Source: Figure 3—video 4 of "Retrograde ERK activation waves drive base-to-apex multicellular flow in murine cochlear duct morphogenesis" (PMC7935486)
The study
The authors culture cochleae dissected from mouse embryos and combine live two-photon imaging of an ERK biosensor, inhibitors and mathematical modelling to ask how cells behave as the duct elongates, bends and coils.

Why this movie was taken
It extends imaging of single optical planes to 3D. The cochlea was dissected at embryonic day 12.5 from a transgenic mouse expressing a FRET biosensor for ERK activity ubiquitously; the capsule over the apex tip was partly removed for imaging. No drug is mentioned. A single panel shows a surface rendering of the lateral side of the duct in a white bounding box. Colour reports ERK activity (FRET/CFP ratio) in the cytosol; no colour key is printed, but magenta is probably high and blue low. The green arrow was added by the authors to mark the ERK activity peak. The printed clock runs from 0 to 1212 min, about 12 min per distinct frame. Scale bar 80 µm. Which end of the view is the apex is not labelled.

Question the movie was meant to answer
How is ERK activity distributed over the lateral surface of the duct, does it change with time, and how do the tissue and its cells move?

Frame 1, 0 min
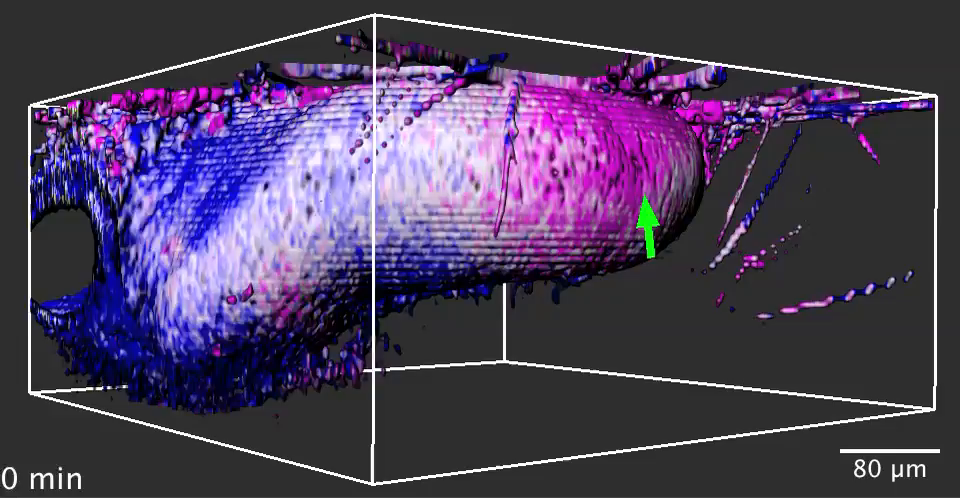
The cochlear duct is a closed epithelial tube that grows out of the otic vesicle, and by embryonic day 12.5 it is elongating and starting to coil within mesenchyme. Its cells proliferate, rearrange and move, so lengthening need not come from division alone. The biosensor changes FRET when ERK phosphorylates it, so the FRET/CFP ratio reports the balance of ERK and opposing phosphatase activity in each region. FGF signalling through Ras, Raf and MEK is a likely input here; FGF9 and FGF20 are expressed in otic epithelium during development (PMC4434254). In other epithelia, ERK activity can travel from cell to cell as waves, coupled to cell stretch and contraction, and cells can migrate against the wave, as in wounded MDCK sheets (PMC7892579). The experiment asks whether the duct's ERK pattern is fixed or moves, and how its cells move meanwhile.

At the start, ERK activity is already strongly regional. Assuming the usual reading of the ratio scale, cells near the rounded, blind end, probably the apex, are the most active. The authors' arrow marks the peak there, and the cap just beyond looks somewhat less active. Activity falls through intermediate levels along the duct to low values toward the opposite, probably basal, end, and is also low along part of the lower flank. One exception is a small, moderately active patch on the lower basal flank, perhaps left by an earlier pulse. The gradient could reflect local ligand, differing cell identity or tissue mechanics; one time point cannot separate these or show movement.

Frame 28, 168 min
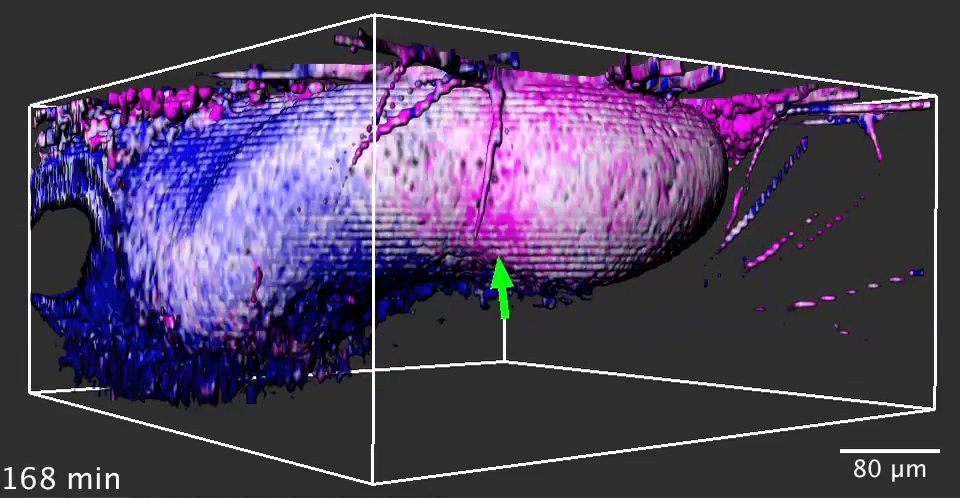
The zone of highest ERK activity travels back from the duct's blind end toward its opposite, probably basal, end, as expected for a signalling wave. The peak shifts by roughly 115 µm in 168 min, about 0.7 µm/min, and seems faster after the first hour, although the curved end foreshortens early distances. Cells near the tip fall to intermediate activity as cells farther back rise, most clearly along the lower flank; the upper flank stays patchily active, so the front is uneven. The active patch on the lower basal flank fades within about two hours, so even the base is not permanently low, and a pulse may have passed before imaging began.

The tip meanwhile advances about 20 µm the other way. The mid-duct strand and the basal groove shift baseward by roughly 15 and 30 µm, so drift of the whole sample cannot explain the tip's advance. Dark pits on the surface, each followed for about an hour, drift tipward at roughly 5 µm/h in the more active regions. Tissue flow therefore does not carry active cells backward; successive cells must switch ERK on and then off, perhaps by stretch- or ligand-driven relay followed by negative feedback.

The initial gradient was therefore partly transient, so fixed cell identity cannot fully explain it.

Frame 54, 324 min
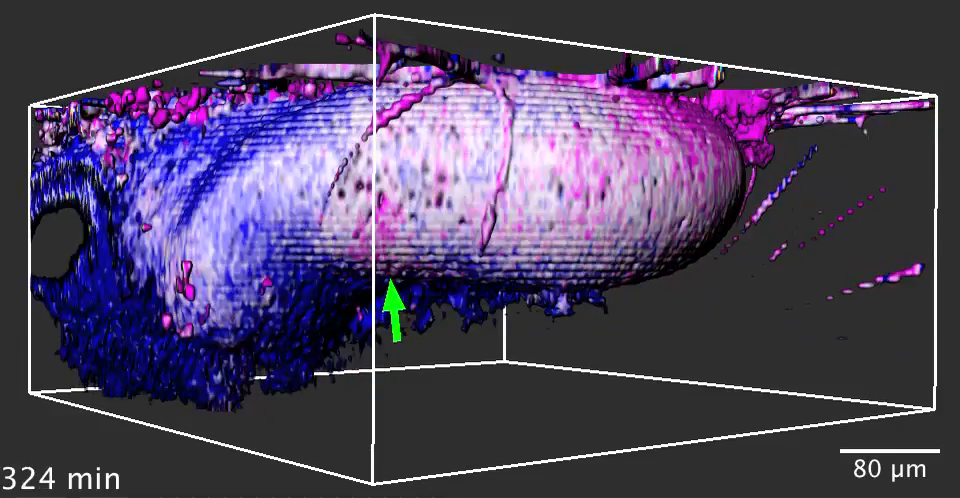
The ERK wave keeps moving toward the probable base but loses strength. The peak marked by the authors shifts about 85 µm in 156 min, or roughly 0.5 µm/min, moving fastest in the middle of the interval. Cells behind it return to intermediate activity, while those ahead rise only briefly. Its high-activity band, still broad at 240 min, shrinks to a small patch on the lower flank near the low-activity basal region. The relay may be failing because basal cells receive less ligand or stretch, or respond less; the movie cannot distinguish these.

Meanwhile, cells at the blind end become active again, mainly on its upper side and most clearly by 324 min. This may be the start of a second wave, implying recovery from inhibition, but it has not yet travelled.

Surface pits in and just behind the active zone drift tipward at roughly 5-8 µm/h, against the wave, which supports counter-wave movement of the epithelium. The tip advances about another 15-20 µm, while the mid-duct strand ends near where it began, having reversed from baseward to tipward at about 240 min. The tip half therefore lengthens, and uniform drift does not account for it.

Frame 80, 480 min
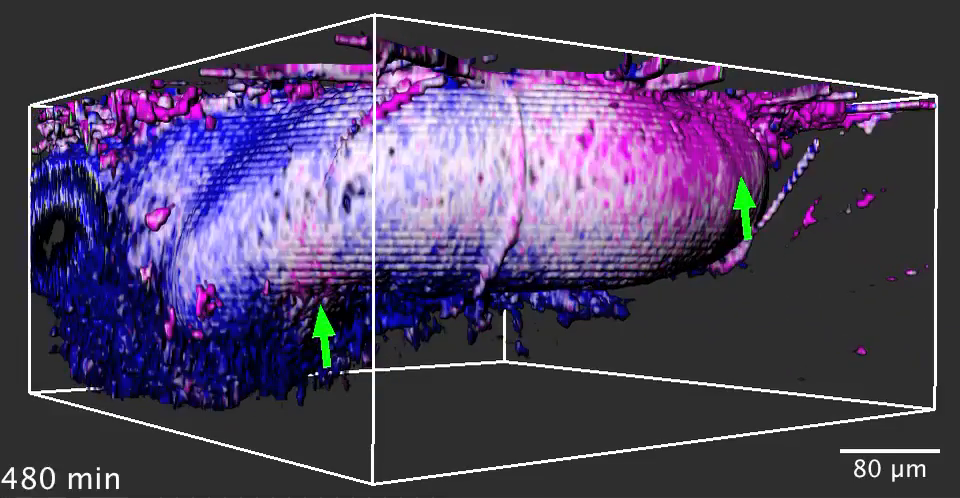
A second ERK wave builds at the duct's blind end before the first has died out. Tip cells that had fallen to intermediate activity intensify from the upper side, and by 480 min high activity covers most of the end and reaches back along the flank. The authors mark this new peak from 420 min, but it stays near the tip, so this zone is broadening more than its peak is travelling.

Tip cells therefore recover responsiveness, probably as negative feedback decays. The repeat time is at least 8 h, because at 480 min the second peak still lies nearer the tip edge than the first did at 0 min. Between the two, cells drop to low-to-intermediate activity, forming a trough.

The first wave moves another 60 µm or so baseward, about 0.4 µm/min and fairly steadily after 348 min. It is narrow and weak but enters previously low-activity cells on the lower flank, so my earlier suggestion of a failing relay was premature; the apparent slowing could partly be foreshortening.

The tip advances about 20 µm, still opposite to the wave. This time the mid-duct strand moves tipward by a similar amount and the basal groove by less, so tissue behind the first wave shifts tipward as a block, or some drift contributes.

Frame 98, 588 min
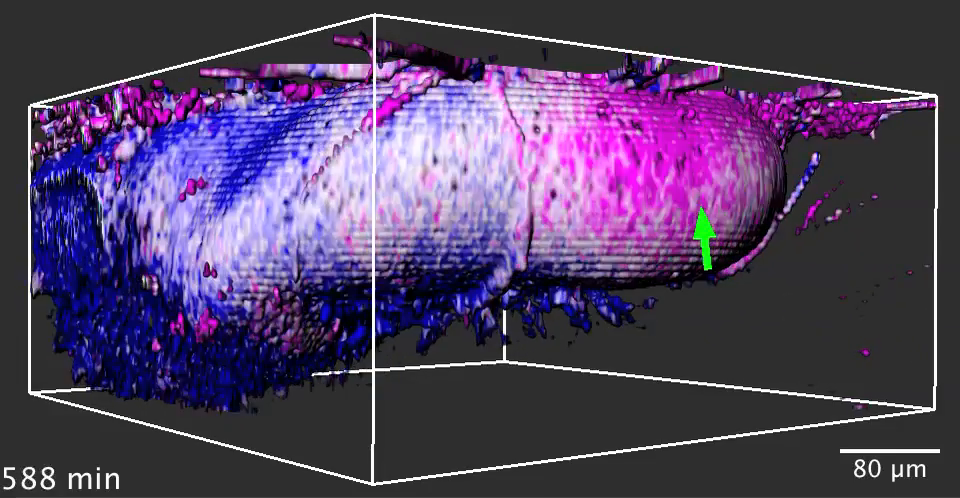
The second ERK wave now leaves the duct's blind end. The peak marked by the authors moves only about 6 µm toward the probable base by 528 min, then about 26 µm in the next hour, roughly 0.4 µm/min and close to the first wave's later speed. The slow start could partly be foreshortening over the curved cap. The active zone's front runs well ahead of that marker: on the upper flank it advances about 45-60 µm in 108 min as cells behind the cap switch on. By 588 min the outermost cap cells have dropped to intermediate activity, probably through renewed negative feedback, so the wave now moves at both its front and its rear.

The first wave is not marked after 492 min but has not vanished. Its dim, moderately active patch slides farther down and baseward around the lower basal flank, so it is leaving the viewed side for the underside. Cells on the lower mid-duct flank sink somewhat lower, deepening the trough between waves.

The tip advances another 14 µm or so, again opposite to the wave, while the strand and basal groove follow it by less than 10 µm.

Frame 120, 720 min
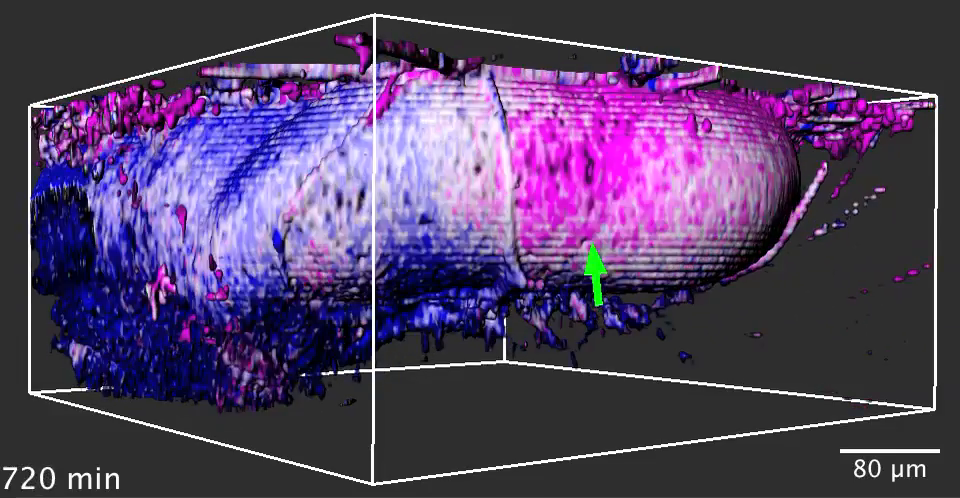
The second ERK wave travels from the tip into the flank, its front and rear moving together. The marked peak moves about 85-90 µm toward the probable base in 132 min, averaging nearly 0.7 µm/min. It covers about 30 µm of that between 624 and 648 min, then settles near 0.5 µm/min; the jump may mean the maximum shifted within a broad active zone rather than true acceleration. On the upper flank the front advances about 60 µm and the rear 45-60 µm, so the high-activity zone keeps its width of roughly 95 µm. Cells ahead switch on about as fast as cells near the cap switch off, as relay followed by negative feedback predicts.

The first wave's dim remnant keeps sliding down the lower basal flank. A faint, unmarked band of intermediate activity follows on the mid-to-lower flank, moving about 45 µm baseward at roughly 0.35 µm/min. It is probably a weak extra pulse, whose origin is unclear.

The few surface pits that can be followed in the active zone drift tipward at roughly 10-20 µm/h, against the wave. The tip advances about 14 µm while the strand and basal groove barely move, so drift is an unlikely explanation and the tip half of the duct is lengthening.

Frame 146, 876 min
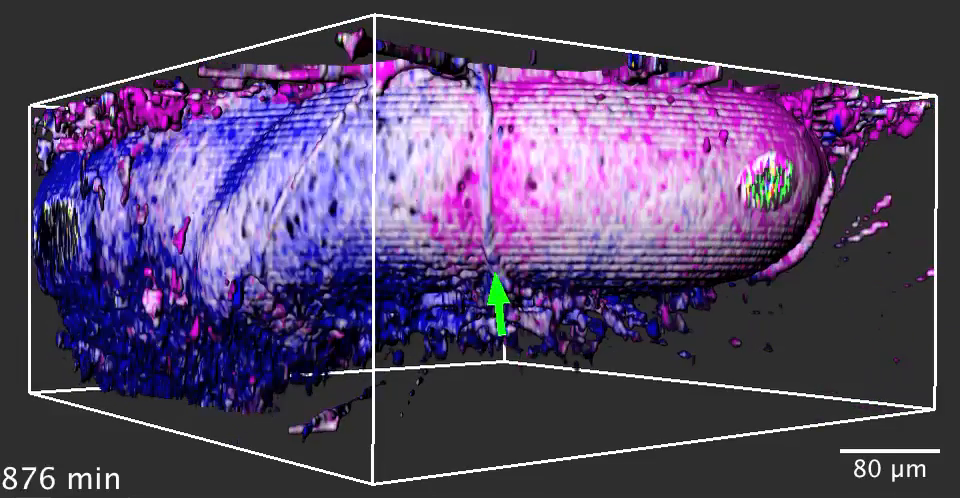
The second ERK wave crosses into the middle of the duct, narrowing and weakening on its upper side. Its peak moves about 78 µm toward the probable base in 156 min, a nearly steady 0.5 µm/min, so the jump noted near 630 min was probably a shift within a broad active zone. Previously intermediate mid-duct cells switch on first as scattered patches, on both sides of a thin strand (perhaps a vessel or fibre) that evidently does not block the relay. Cells behind fall to intermediate activity. The faint band ahead on the lower flank moves on baseward and fades by about 840 min.

Upper cap cells intensify again from roughly 860 min, perhaps starting a third wave about 9 h after the second emerged, as recurring release from feedback would predict. The speckled patch at the tip is probably a rendering or volume-edge artefact, not ERK.

The tip advances about 20 µm at a fairly steady rate, while the basal groove barely moves and the strand slides nearly 20 µm baseward. Opposite motions within one tissue rule out simple whole-sample drift and favour elongation, though bending or rotation could contribute. The strand may not report epithelial flow, since the few trackable pits just tipward of it move tipward.

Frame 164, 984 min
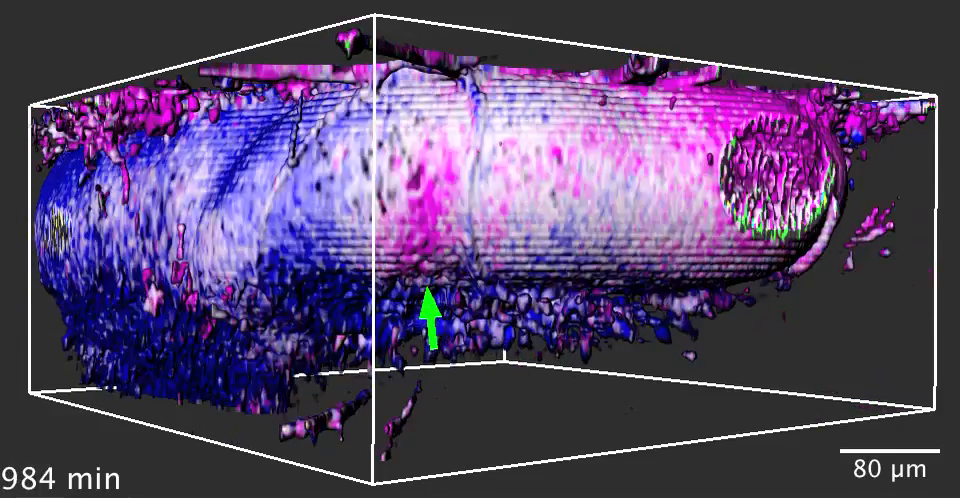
The second ERK wave moves fully onto the basal side of the strand, as successive mid-duct cells switch on and those behind fall to intermediate or lower activity. Its marked peak travels about 54 µm, mostly by 948 min, then slows markedly. Scattered active cells have merged into a compact, narrow band that is stronger on the middle and lower flank, while the upper flank dims by 984 min. The wave is therefore not simply decaying; probably neighbouring cells there now fire more synchronously.

Upper-side tip cells intensify, clearly from about 936 min, and activity spreads along the upper flank, supporting a third wave building after recovery, though no peak has yet separated from the tip.

The tip advances roughly 10 µm, still against the waves, while the strand slides another 15-20 µm baseward and then stalls, so the tissue between them lengthens. The speckled patch grows from about 40 to 90 µm across, probably because the tip is pushing through the edge of the imaged volume, where its surface is cut off. A similar cut-off patch at the basal end shrinks, so bending or tilting probably accompanies elongation; without cell tracks, these cannot be separated from sample rotation.

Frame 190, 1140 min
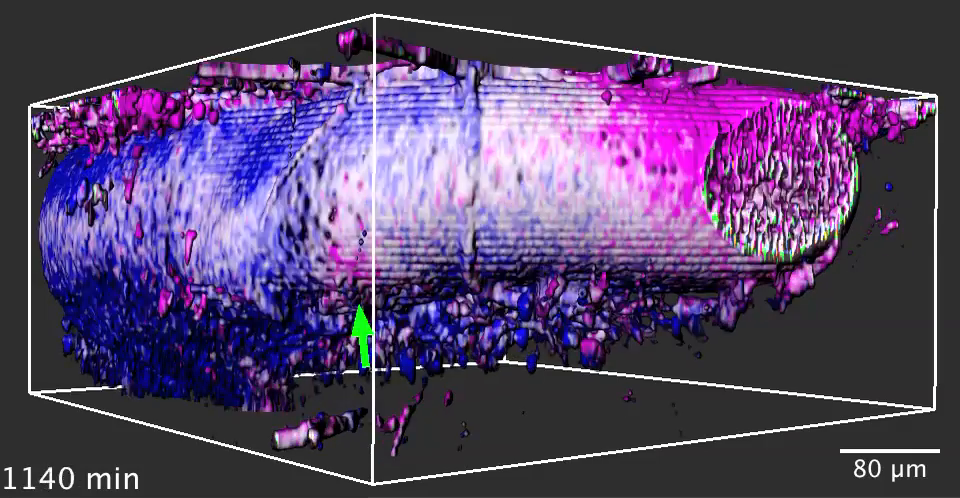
The second ERK wave reaches the edge of the low-activity basal region and fades. Its marked peak advances about 54 µm in 156 min, a fairly steady 0.35 µm/min, slower than its earlier 0.5. Upper-flank cells lose activity first, by about 1032 min, then mid-flank cells by about 1080-1100 min, leaving a small, pale patch on the lower flank by 1140 min. The first wave narrowed and weakened similarly near here, suggesting that local responsiveness, ligand or tissue curvature damps each wave. Cells behind return to intermediate activity, probably through negative feedback.

Near the tip, scattered activity consolidates into a compact, intense zone on the upper flank while the lower side stays mostly intermediate. Its front has already advanced about 70 µm baseward in this interval, roughly 0.45 µm/min, so a third wave is spreading along the upper flank even though the tip itself remains active and no peak is marked.

The visible tip edge advances roughly 10 µm while the mid-duct strand hardly moves. The tip's cut-off face widens to about 125 µm, the basal one disappears, and the basal fold shifts about 18 µm tipward and looks deeper, fitting bending with elongation, though rotation remains possible.

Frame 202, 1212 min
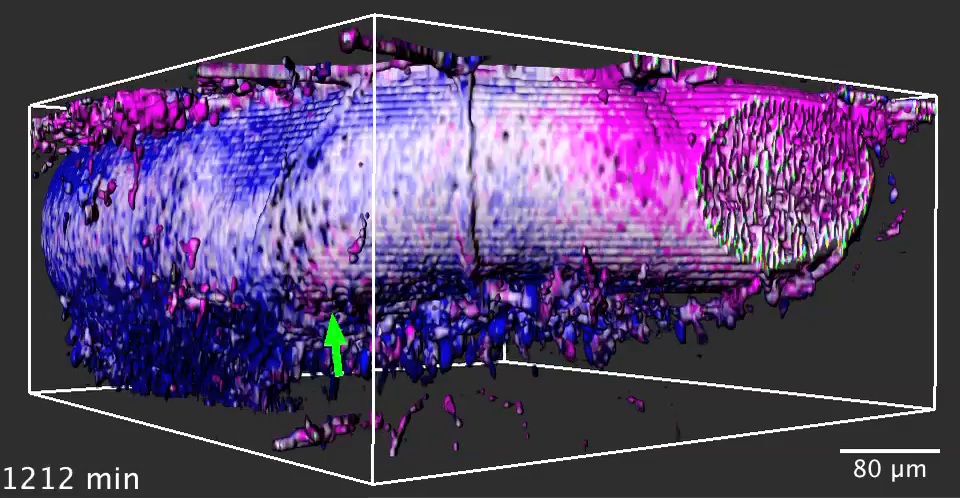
The third ERK wave continues to spread from the tip. Upper-flank cells on its basal side switch on, so the high-activity zone's front advances another 20-30 µm and extends down the flank, while cells beside the cut-off tip face become patchier and paler. That is the earlier sequence of relay ahead and probable negative feedback behind, although the authors mark no third peak yet.

The second wave's marked peak moves only about 22 µm toward the probable base in 72 min (0.3 µm/min), pausing from about 1164 to 1188 min. Its patch holds its strength until about 1176 min, then pales into scattered cells while the last activity slips down around the lower flank. This wave too dwindles near the low-activity basal region, and part of it may pass to the hidden underside, as the first wave's remnant did.

The visible tip edge advances another 12 µm or so as its cut-off face widens to about 140 µm, while the mid-duct strand and basal groove stay put, so drift along the duct is unlikely. Repeated tip-to-base waves thus accompany opposite tip advance, and earlier pits in active tissue moved tipward too, consistent with counter-wave cell flow. No perturbation here shows that ERK drives it.

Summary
The cochlear duct relays ERK activity along its epithelium while its tip extends. ERK activity first peaked near the blind end, probably the apex (0 min), while a patch on the lower basal flank, perhaps left by an earlier pulse, was fading. The peak then moved toward the probable base, with tip cells falling to intermediate activity; by 324 min it was a small patch on the mid-to-lower flank. It was no longer marked after 492 min, but a dim remnant slid around the lower basal flank beyond 700 min. Tip cells reactivated from about 324 min and launched a second wave, marked from 420 min. It reached the near-tip flank by 720 min, mid-duct by 876-984 min, and dwindled near the low-activity basal region by 1212 min, mostly travelling at 0.3-0.7 µm/min. A faint unmarked band preceded it on the lower flank (about 600-840 min). A third zone built from about 860 min, and its front was spreading along the upper flank between 984 and 1212 min. The visible tip edge advanced roughly 140 µm in total, opposite to the waves. Cell-to-cell activation followed by negative feedback and recovery would explain this, but the mechanism was not tested here.

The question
The movie answers most of this. It is clear on ERK: activity is regional, generally higher toward the tip and mostly low in parts of the base, and it changes as repeated tip-to-base waves. The peak positions at 0 and 324 min show the first wave, those at 720, 984 and 1212 min the second, and the tip at 984 and 1212 min the third. It is clear that the visible tip advances. The mid-duct strand and basal groove often stay put or move the other way, so whole-sample drift is not the main cause; 984-1212 min suggests accompanying bending, although rotation and the cut-off tip face limit measurement. Cell movement is answered only partly: surface pits drift tipward at roughly 5-10 µm/h, sometimes faster, where ERK is high, and show little net drift where it is low. That supports counter-wave flow, but few pits can be followed and they are not identified cells. The reading assumes the usual ratio scale.

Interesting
1. Tip cells reactivate about every 9 h while an earlier wave is still travelling, and the second wave passes mid-duct 11-12 h after the first. The tip may act as a pacemaker, with negative feedback setting the interval and slower travel stretching it. Confidence is moderate: few intervals are seen, and partial capsule removal there could contribute. Test: longer imaging, tip removal, and inhibiting candidate feedback phosphatases.

2. Both marked waves narrow to the lower flank and fade near the low-activity basal region, although the first leaves a dim remnant that slides toward the underside. Basal cells may respond less, receive less ligand or stretch differently. I am fairly sure of the pattern on this surface, but the underside is hidden. Test: image the underside, and use uniform FGF or optogenetic ERK activation to compare regional responses.

3. Reactivation starts on the upper side of the tip (by 324 min, again from about 860 min), and upper-flank cells lose the late second wave first. This asymmetry might bias cell flow and help bend the duct. Confidence is low, since viewing angle could contribute. Test: track cells on both sides, then perturb ERK on one side and measure curvature.

